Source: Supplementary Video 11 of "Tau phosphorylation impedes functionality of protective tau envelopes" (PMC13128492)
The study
The authors examine how tau binds to microtubules, using purified proteins and living cultured cells, and how phosphorylation or loss of part of the protein alters this binding. In cells, they disturb binding by briefly raising the pH of the medium.

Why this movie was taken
It is one of a set comparing full-length tau, truncated tau, and tau with the kinase Cdk5/p25 under the same treatment. Here an IMCD-3 cell (mouse kidney line) expresses GFP–tau-∆N, tau lacking its N-terminal part (residues 242–441 remain). Left panel: GFP–tau-∆N. Right panel: mScarlet–tubulin, marking microtubules, in the same field. The mScarlet–tubulin line was transfected with the tau construct, so neighbouring cells may show tubulin only. Live TIRF imaging at 37 °C, one frame every 20 s for 10 min. The printed clock runs from -1.00 to 9.00 min; at 0 min regular medium is replaced by medium adjusted to pH 8.4. Scale bar 5 µm.

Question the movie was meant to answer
How, if at all, do the amount and distribution of truncated tau along microtubules change over time after the pH of the medium is raised?

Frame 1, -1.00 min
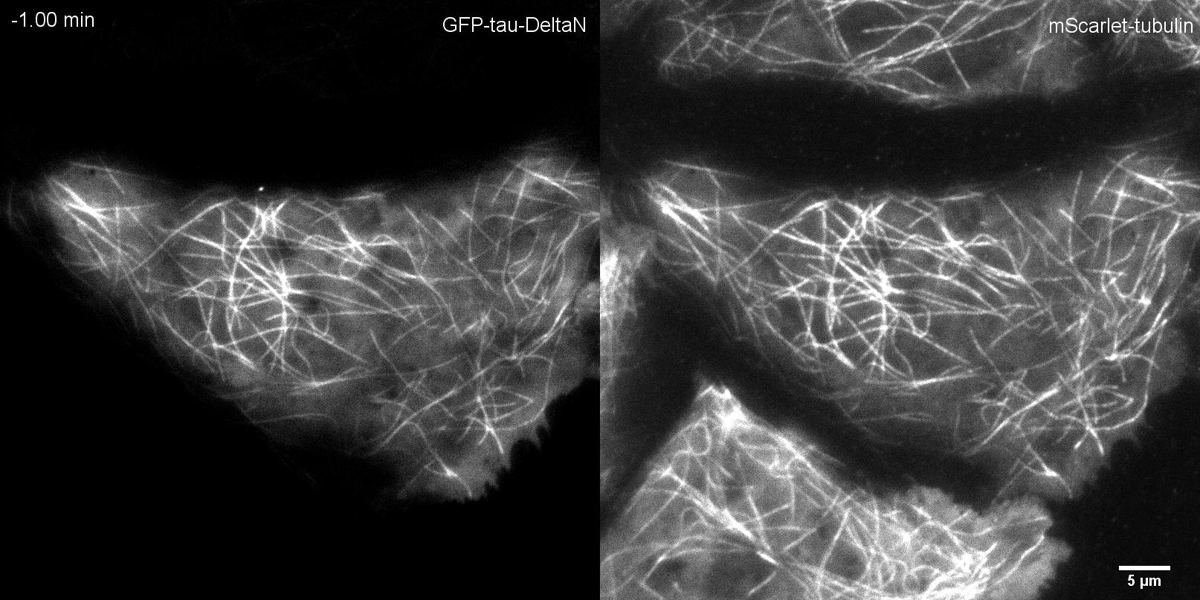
Tau is a largely disordered protein that binds along the outside of microtubules through its repeat domain, exchanging quickly between the lattice and the cytosol. In other work, full-length tau can also bind cooperatively, forming cohesive patches, or envelopes, that release tau more slowly than the surrounding lattice. Tau-∆N keeps the repeats and C-terminus but lacks the N-terminal projection region and almost all of the proline-rich region, which help tau bind and cooperate. Raising the pH should weaken binding: tau's repeats carry histidines that, in other studies, make its affinity pH-sensitive, and loss of their positive charge would loosen the grip on acidic tubulin. The test is whether truncated tau then leaves evenly, leaves in patches, or stays.

One minute before the medium change, the transfected cell is at baseline. GFP–tau-∆N decorates nearly the whole microtubule network near the basal membrane, matching mScarlet–tubulin filament for filament, so the repeat-containing fragment is enough for binding. The signal runs fairly continuously along individual filaments without clear patch boundaries; the brightest spots lie where microtubules cross or bundle. A diffuse cytoplasmic haze suggests a substantial unbound pool. Neighbouring cells show microtubules but essentially no tau, so they provide a tubulin-only reference.

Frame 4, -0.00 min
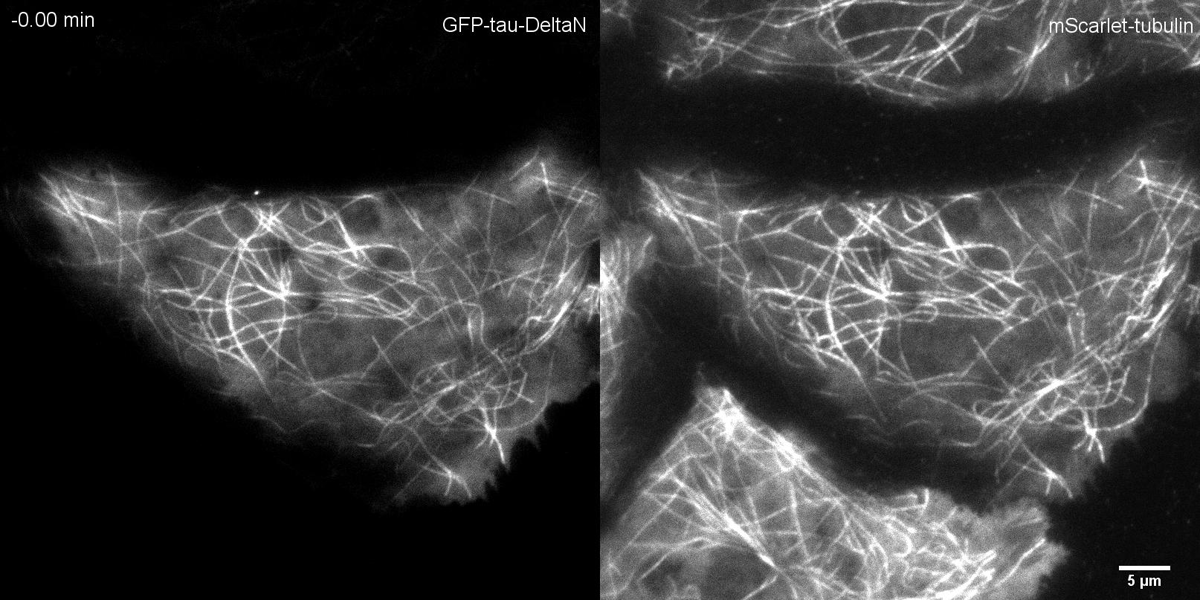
The cell is still at its resting pH, and truncated tau keeps its hold on a network that is constantly remodelling. Over this minute microtubules slide, bend and curl: hooks and loops form near the upper margin and among the central filaments, while filaments in the lower right gather into a tighter bundle. Motor forces and growth against obstacles probably drive this buckling, and the tubulin-only neighbours rearrange too, so tau is not required for it.

GFP–tau-∆N traces nearly all of these filaments in their new positions, as expected whether bound molecules are carried along or rapidly exchange with the cytosolic pool; the movie cannot separate these. Tau shows no clear, sustained loss and no sharp-edged patches. The newly gathered bundle stands out more in tubulin than in tau, but this one local mismatch is weak evidence for selective release. This is the baseline: later shifts in filament position alone should not be read as tau unbinding.

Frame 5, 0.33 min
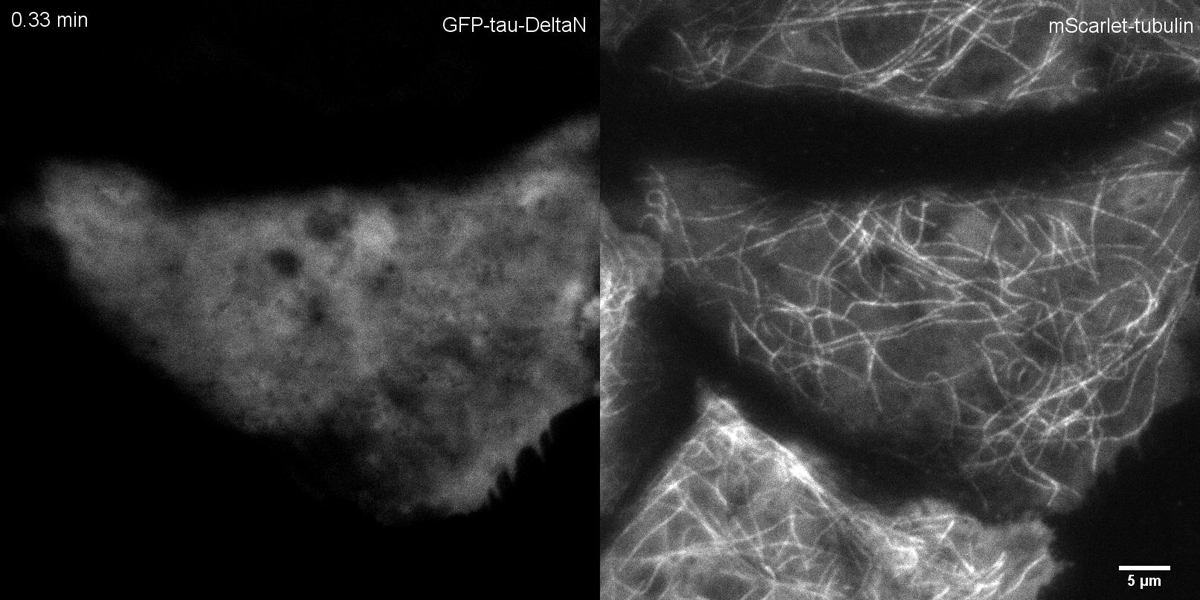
Truncated tau has come off essentially the whole microtubule network within one 20 s interval of the pH change. GFP–tau-∆N no longer traces filaments anywhere in the cell: its excess signal along tubulin-marked filaments falls by about 95%. What remains is a cytoplasmic haze, broken by dark spots that are probably organelles excluding it. The haze between former filaments is no brighter than before, and total tau signal in the TIRF layer drops by about a fifth. Tubulin background drops more than the haze does, however, which fits released tau spreading through the cell depth rather than being lost. GFP should not dim at alkaline pH, which argues against quenching.

mScarlet–tubulin still shows many sharp microtubules, so tau left an intact lattice. The likely cause is a rapid cytosolic pH rise weakening the repeats' grip, though intracellular pH was not measured. Any order of release is faster than the frame rate. In the companion movie of full-length tau, short bright segments survive on the lattice at this same time; none survive here, consistent with weak, non-cooperative binding by the fragment.

Microtubules in this cell lose about a third of their contrast, and the central bundles and convergence points loosen. The tau-free neighbours lose about a fifth, so a shared effect of the medium change is involved and loss of tau might add to it.

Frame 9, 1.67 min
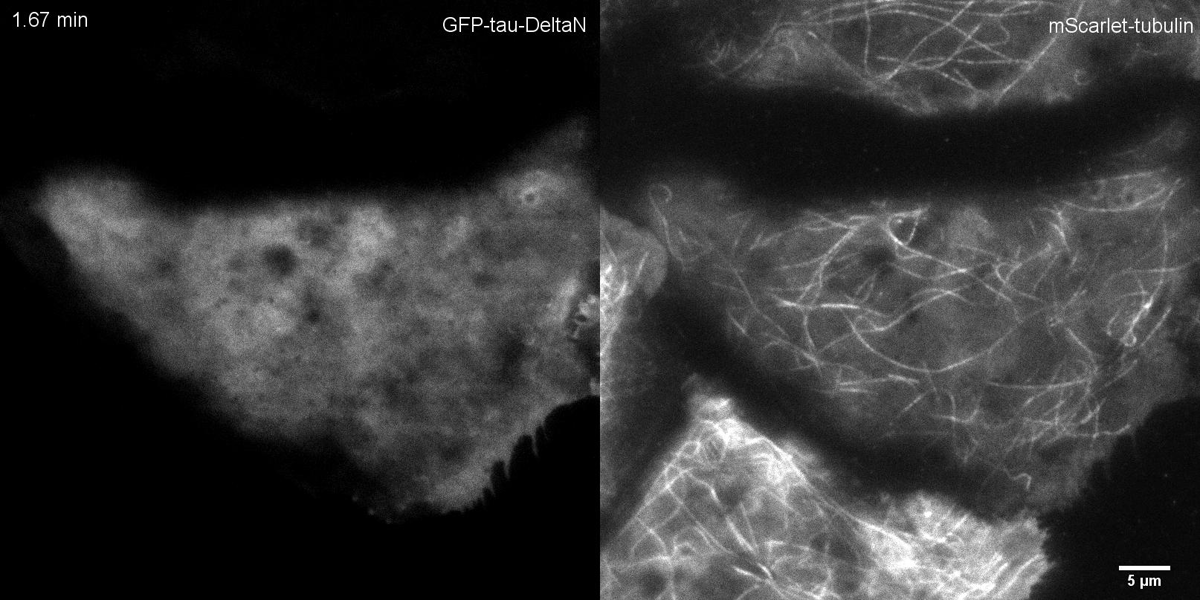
GFP–tau-∆N stays in the cytosol and traces no filaments over this interval, so the new binding balance strongly favours the unbound state. Long filaments still cross the cell centre but carry no resolvable tau, with an average excess no more than about a tenth of its starting value, so lack of available lattice cannot explain the diffuse signal. Its haze holds or rises slightly, so there is no sign that the protein is being lost.

The slower response is in the microtubules themselves. The network thins over successive frames, leaving wider gaps and shorter segments, and the visible filament length in this cell falls by roughly 40%. The tau-free neighbour above thins too, so losing tau is not required, though it could add to the effect in this cell. Net depolymerization is possible, but pH alone does not predict it: purified tubulin assembles best near pH 6.3–6.9, whereas in living cells higher pH has been linked to more polymerization (PMC3583677). In TIRF, some filaments may simply have moved away from the coverslip. The lower neighbour keeps a denser network, although its filaments stand out less from a brightening tubulin haze, so the response varies between cells.

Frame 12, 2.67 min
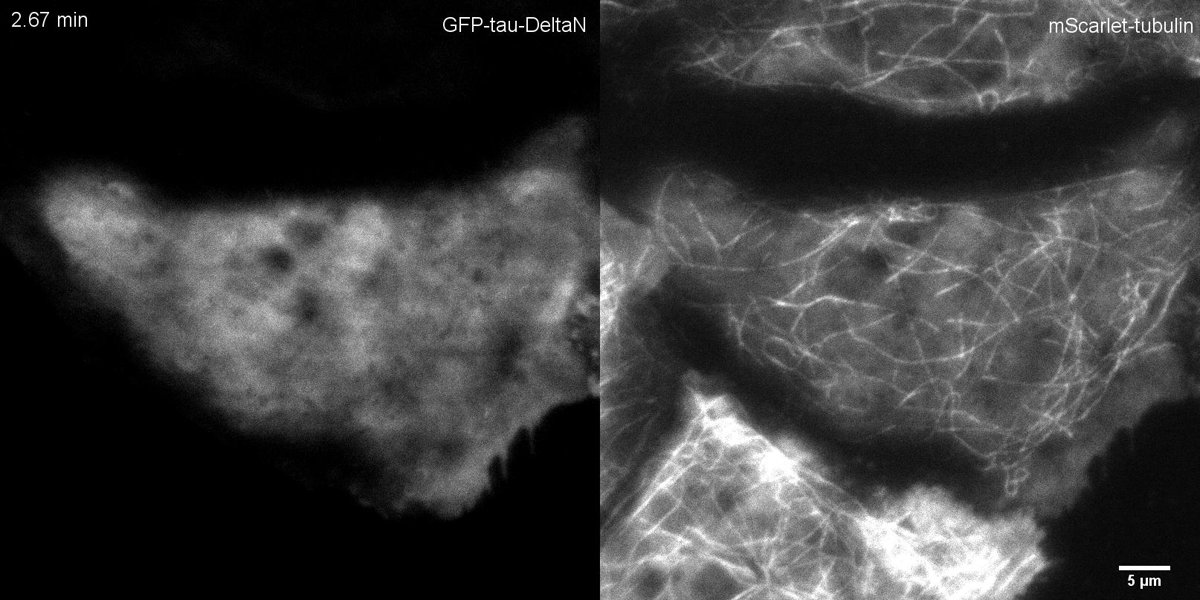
The microtubule network stops thinning and rearranges at a sparse level, while truncated tau stays off it. Total visible filament length barely changes over this minute. Finer mScarlet–tubulin filaments appear on the right side of the transfected cell, where gaps had opened, but the centre becomes slightly sparser and filaments remain fainter than before treatment. The earlier net loss has therefore halted without clear net regrowth; new growth on the right, sliding, or filaments moving back toward the coverslip could all explain the local gain.

GFP–tau-∆N remains a cytosolic haze with no resolvable filaments. The haze brightens by about 15% while tubulin background rises by about 10%, so part of this may be the cell settling back toward the coverslip rather than more tau. Since lattice is still present, the fragment's continued absence points to weak binding, probably because cytosolic pH is still raised.

Some microtubules now curl into small loops at the lower right margin and along the left flank, probably as growing or motor-driven filaments buckle against the cell edge. Similar rings form at the edge of the tau-free upper neighbour, so tau release is not needed for this.

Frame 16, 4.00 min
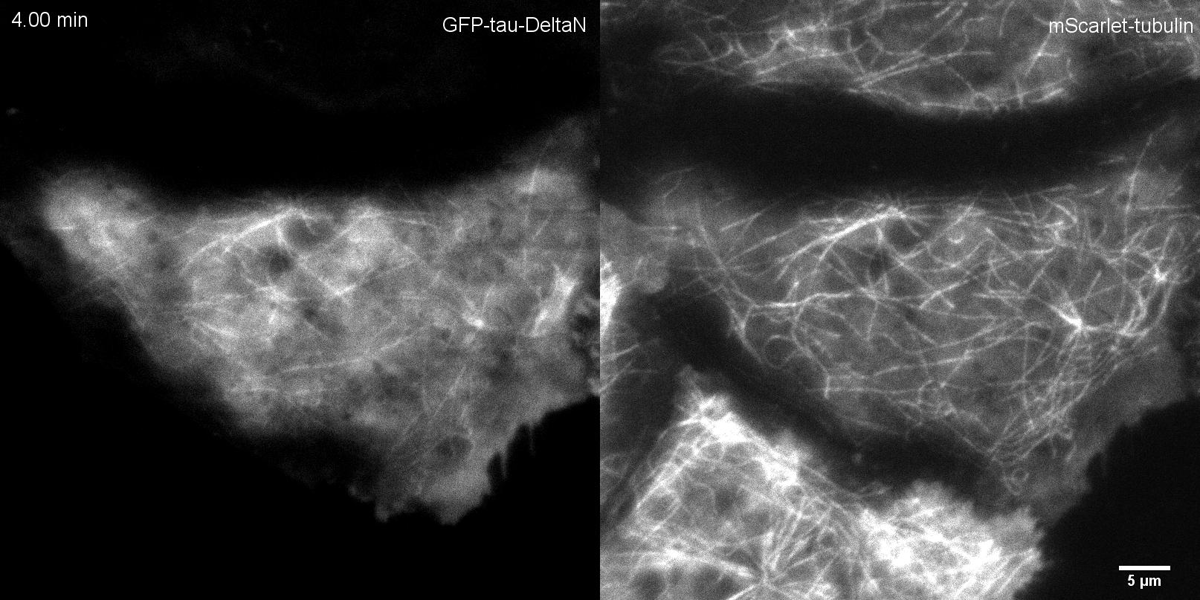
Truncated tau is returning to microtubules with the pH 8.4 medium apparently still in place, so its release is reversible. GFP–tau-∆N first reappears as faint filaments at about 3.3 min, and by 4 min it traces many, matching mScarlet–tubulin. Comparable filaments carried no resolvable tau at 2.67 min, and tau has risen several-fold relative to tubulin on them, so more lattice alone cannot explain this; affinity has probably risen. A likely cause is that the cell is bringing its cytosolic pH back down, for example by bicarbonate-exporting exchangers such as AE2, which work at high cellular pH (PMC10066210), though pH was not measured.

Rebinding builds over several frames, whereas release took one, probably following gradual pH recovery rather than tau's own fast binding. The haze is now about a third brighter than before treatment, while tubulin background is only back to its starting level. The extra haze is therefore probably the released pool, so recovery is partial; a small pH effect on GFP brightness cannot be excluded. Tau is brightest on bundles and at a convergence point on the right, where tubulin is also concentrated; this needs no cooperative patches, and none with sharp edges appear. The microtubule network now clearly starts to fill in, consistent with regrowth or return to the coverslip, to which returning tau might contribute.

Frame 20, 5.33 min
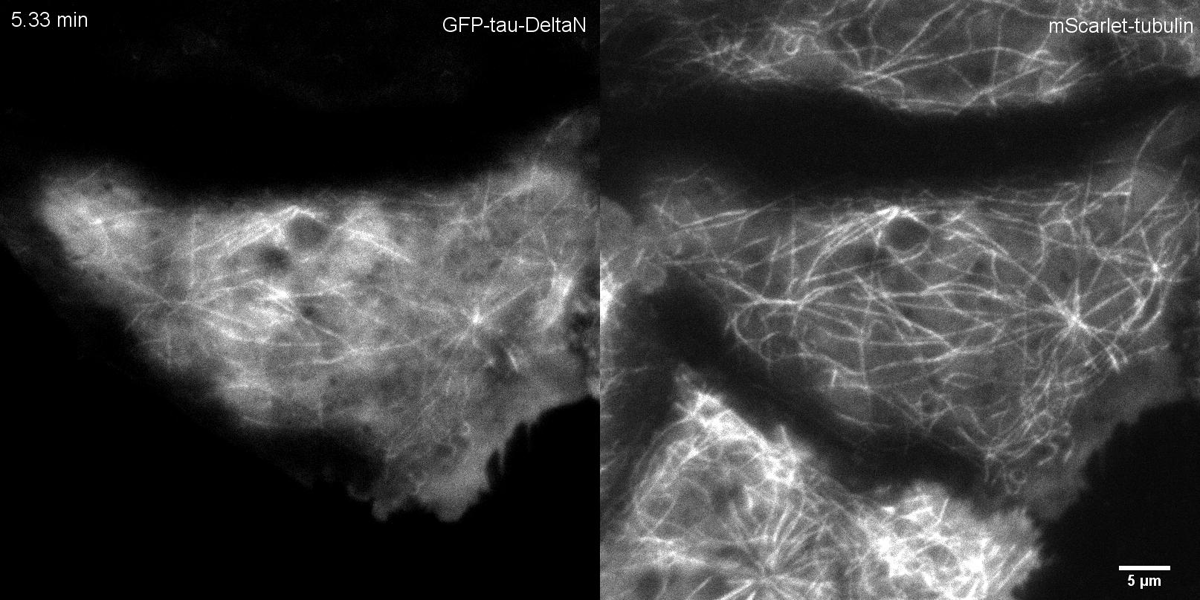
Truncated tau keeps regaining its hold on microtubules, but slowly and incompletely. GFP–tau-∆N now follows more long filaments with modestly better contrast, including arms radiating from the right-hand convergence point and filaments fanning inward from the left flank. The cytosolic haze is still strong, so much of the tau remains unbound. Because rebinding has slowed since its first appearance, affinity is probably still below baseline, perhaps because cytosolic pH has only partly recovered. Tau follows the filaments without sharp-edged patches, so rebinding again looks distributed rather than cooperative.

The microtubules also become longer and more continuous across the cell centre, and the right-hand convergence point opens into a clearer aster, possibly an organizing centre. Continued growth and sliding could both produce this. The upper tau-free neighbour also gains long filaments, so returning tau is not required. Near the upper margin, a round compartment excluding both proteins enlarges, probably a vacuole swelling or settling against the coverslip, and microtubules skirt it.

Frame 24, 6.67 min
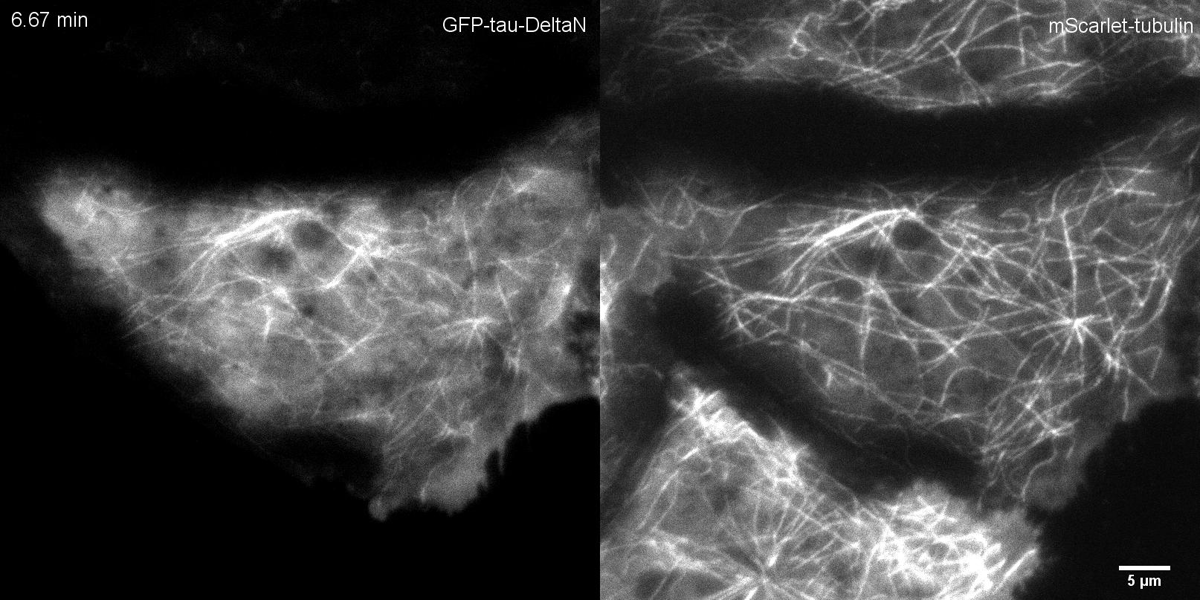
Truncated tau gains a little more on the microtubules, largely because the filaments themselves become denser and sharper. From 6 min GFP–tau-∆N marks central filaments and their crossings more clearly, and by 6.67 min fine filaments at the left flank and lower right margin also carry it. Its excess along filaments rises by about a quarter over this interval, but mScarlet–tubulin on the same filaments rises by about 15%, so tau per unit of tubulin improves only slightly. Continued pH recovery may explain that small part; bundling or closer contact with the coverslip could explain the rest. The haze between filaments remains strong, so the balance is still short of baseline.

Microtubules also gather: several filaments arching over the round compartment draw together into a thick bundle by 6 min, and tau brightens with tubulin there. That match fits more lattice per unit area rather than a cooperative patch. Sliding or zippering could form the bundle; returning tau might stabilize it, but similar bundling occurred before the pH change. Several small loops along the left and lower margins open or disappear, suggesting that buckled filaments straighten or depolymerize.

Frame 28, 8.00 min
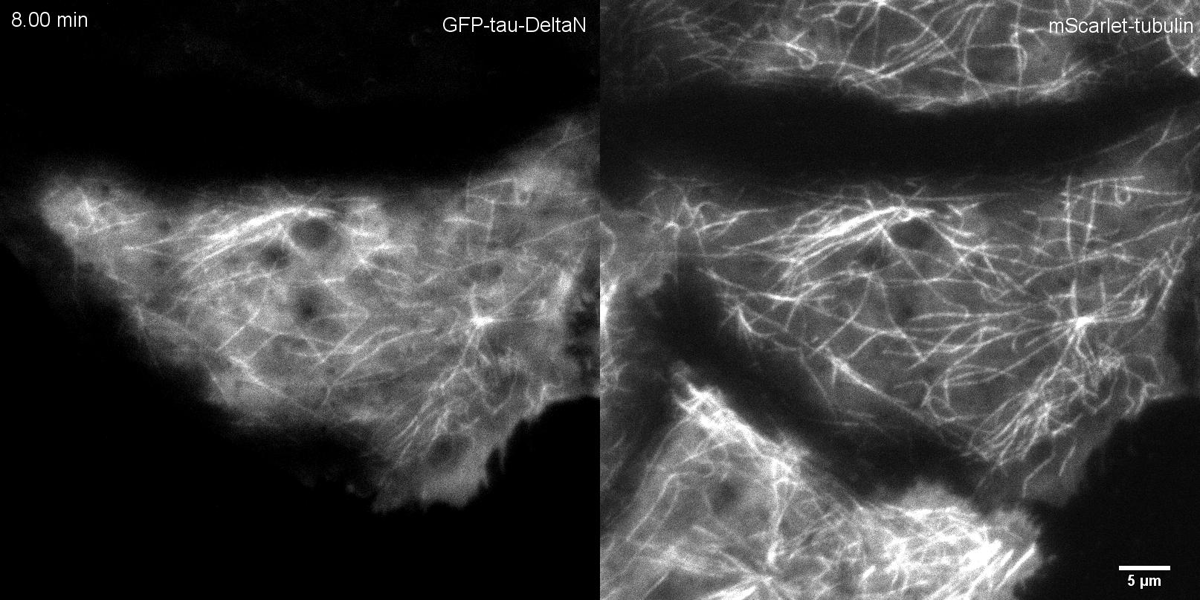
Truncated tau holds a partly recovered balance between microtubules and cytosol, with little further net binding over this interval. GFP–tau-∆N follows the rearranged filaments, and its excess relative to tubulin stays nearly flat at about two-thirds of the value before treatment, while the haze between filaments stays strong. Affinity therefore probably remains below baseline, with no sign of a continuing rise.

The microtubules keep reorganizing. Crossings in the cell centre come apart, while filaments from the right-hand aster extend inward as a more parallel fan, by growth, sliding or both. Below the aster, filaments gather into a brush-like array by 8 min. Tau brightens at the aster's hub and along this array where tubulin is also concentrated, again fitting local lattice density without sharp-edged patches. Near the upper right margin, a filament curls into a tiny ring by about 7.3 min, apparently around a small dark body that excludes tau. Tau outlines the ring too, so the fragment can probably bind strongly bent as well as straight microtubules.

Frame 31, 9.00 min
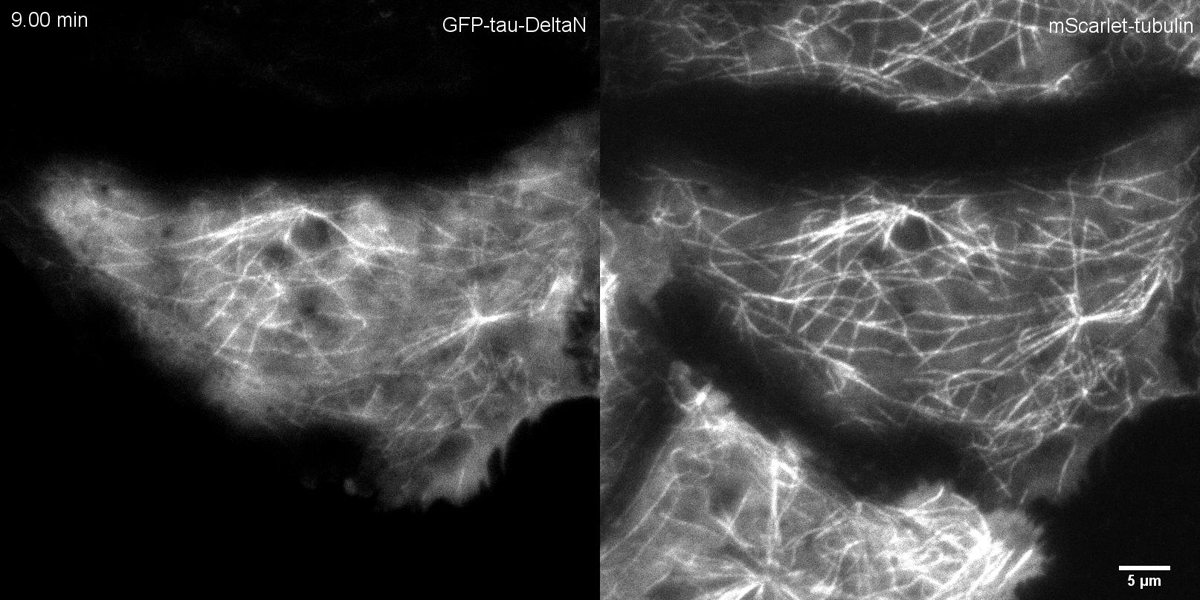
Truncated tau ends the recording redistributed between lattice and cytosol, with its balance essentially level over this last minute. GFP–tau-∆N stands out a little more sharply by 9 min on the central filaments, those beside the round compartment and the aster's arms, but tubulin becomes denser and sharper there in step, so this need not mean higher affinity. Strong haze persists, and the left flank bundle is clear in tubulin but poorly resolved in tau. Tau's excess along filaments is a little under 60% of its starting value, so recovery remains incomplete, probably because cytosolic pH has not fully returned to baseline.

Microtubules below the compartment form a denser mesh as short oblique filaments cross the long ones, while the brush-like array under the aster loosens. Hooks that curl up near the lower margin at 8.33 min largely open out, consistent with transient buckling.

Overall, the fragment left the lattice within one frame and returned over minutes, without resolvable sharp-edged patches. This favours weak, reversible, largely non-cooperative binding, although fast or small-scale cooperativity could be missed.

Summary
Tau-∆N keeps the microtubule-binding repeats, so it can exchange between lattice and cytosol, with a balance that apparently depends on pH. From -1 to 0 min it decorated nearly the whole network fairly continuously, over a cytosolic pool. By 0.33 min, the first frame after the change to pH 8.4, it had left every resolvable filament and remained as a cytosolic haze, while many microtubules survived. Weaker charge-based binding after a rise in cytosolic pH is the probable cause. The microtubules thinned until about 1.67 min, stayed sparse to about 2.67 min, then filled back in gradually. Tau reappeared faintly at about 3.3 min, traced many filaments by 4 min and approached a plateau from about 6.3 min, reaching a little under 60% of its starting excess along filaments. The haze grew to about a third above its starting level by 4 min and stayed strong. Microtubules meanwhile regrew or returned to the coverslip, bundled and formed a right-hand aster. Tau-free neighbours also dimmed, curled and rearranged, so tau release is not required for such remodelling.

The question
The movie answers clearly for amount over time: truncated tau falls from extensive decoration (-1.00 min) to no resolvable binding (0.33 to 2.67 min), then partly returns (4.00, 6.67 and 9.00 min). Surviving filaments in tubulin, the persistent and later brighter haze, and tau's return show release rather than loss of microtubules or of protein.

For distribution, binding before release and after return follows filaments without sharp-edged patches, and bright sites mostly match dense tubulin. Release was complete within one frame, so its spatial order is unseen. The companion movies give the comparison: after the same treatment and interval, full-length tau and tau with Cdk5/p25 keep short bright segments on the lattice and spread again within about two minutes. The fragment keeps none and returns later. This supports loss of cooperative, patch-forming binding with the truncation, though each condition is a single movie and expression levels may differ.

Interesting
First, tau returns although the medium apparently stays alkaline, and much more slowly than it left. The cell may be restoring its cytosolic pH, and a weaker binder would need more recovery before it rebinds, which could explain why full-length tau returns sooner. The return is clear; the cause is a moderately confident guess. A ratiometric pH sensor imaged with tau, with bicarbonate transport blocked, would test it.

Second, an aster becomes prominent in the transfected cell by 4 min, and a similar one appears in the tau-free lower neighbour. Alkaline stress may promote motor-driven focusing, raise nucleation at existing organizing centres, or expose them to TIRF, without needing tau. I am confident of the pattern, but not the cause. Medium exchange at unchanged pH, centrosome and EB-protein markers, and dynein inhibition would help.

Third, a round compartment near the upper margin excludes both proteins and becomes larger and sharper between 4 and 9 min, with microtubules arching over it. It might be a vacuole swelling with the ionic change, or settling onto the coverslip. Confidence is low; a lysosome or endosome dye with confocal stacks would distinguish these.

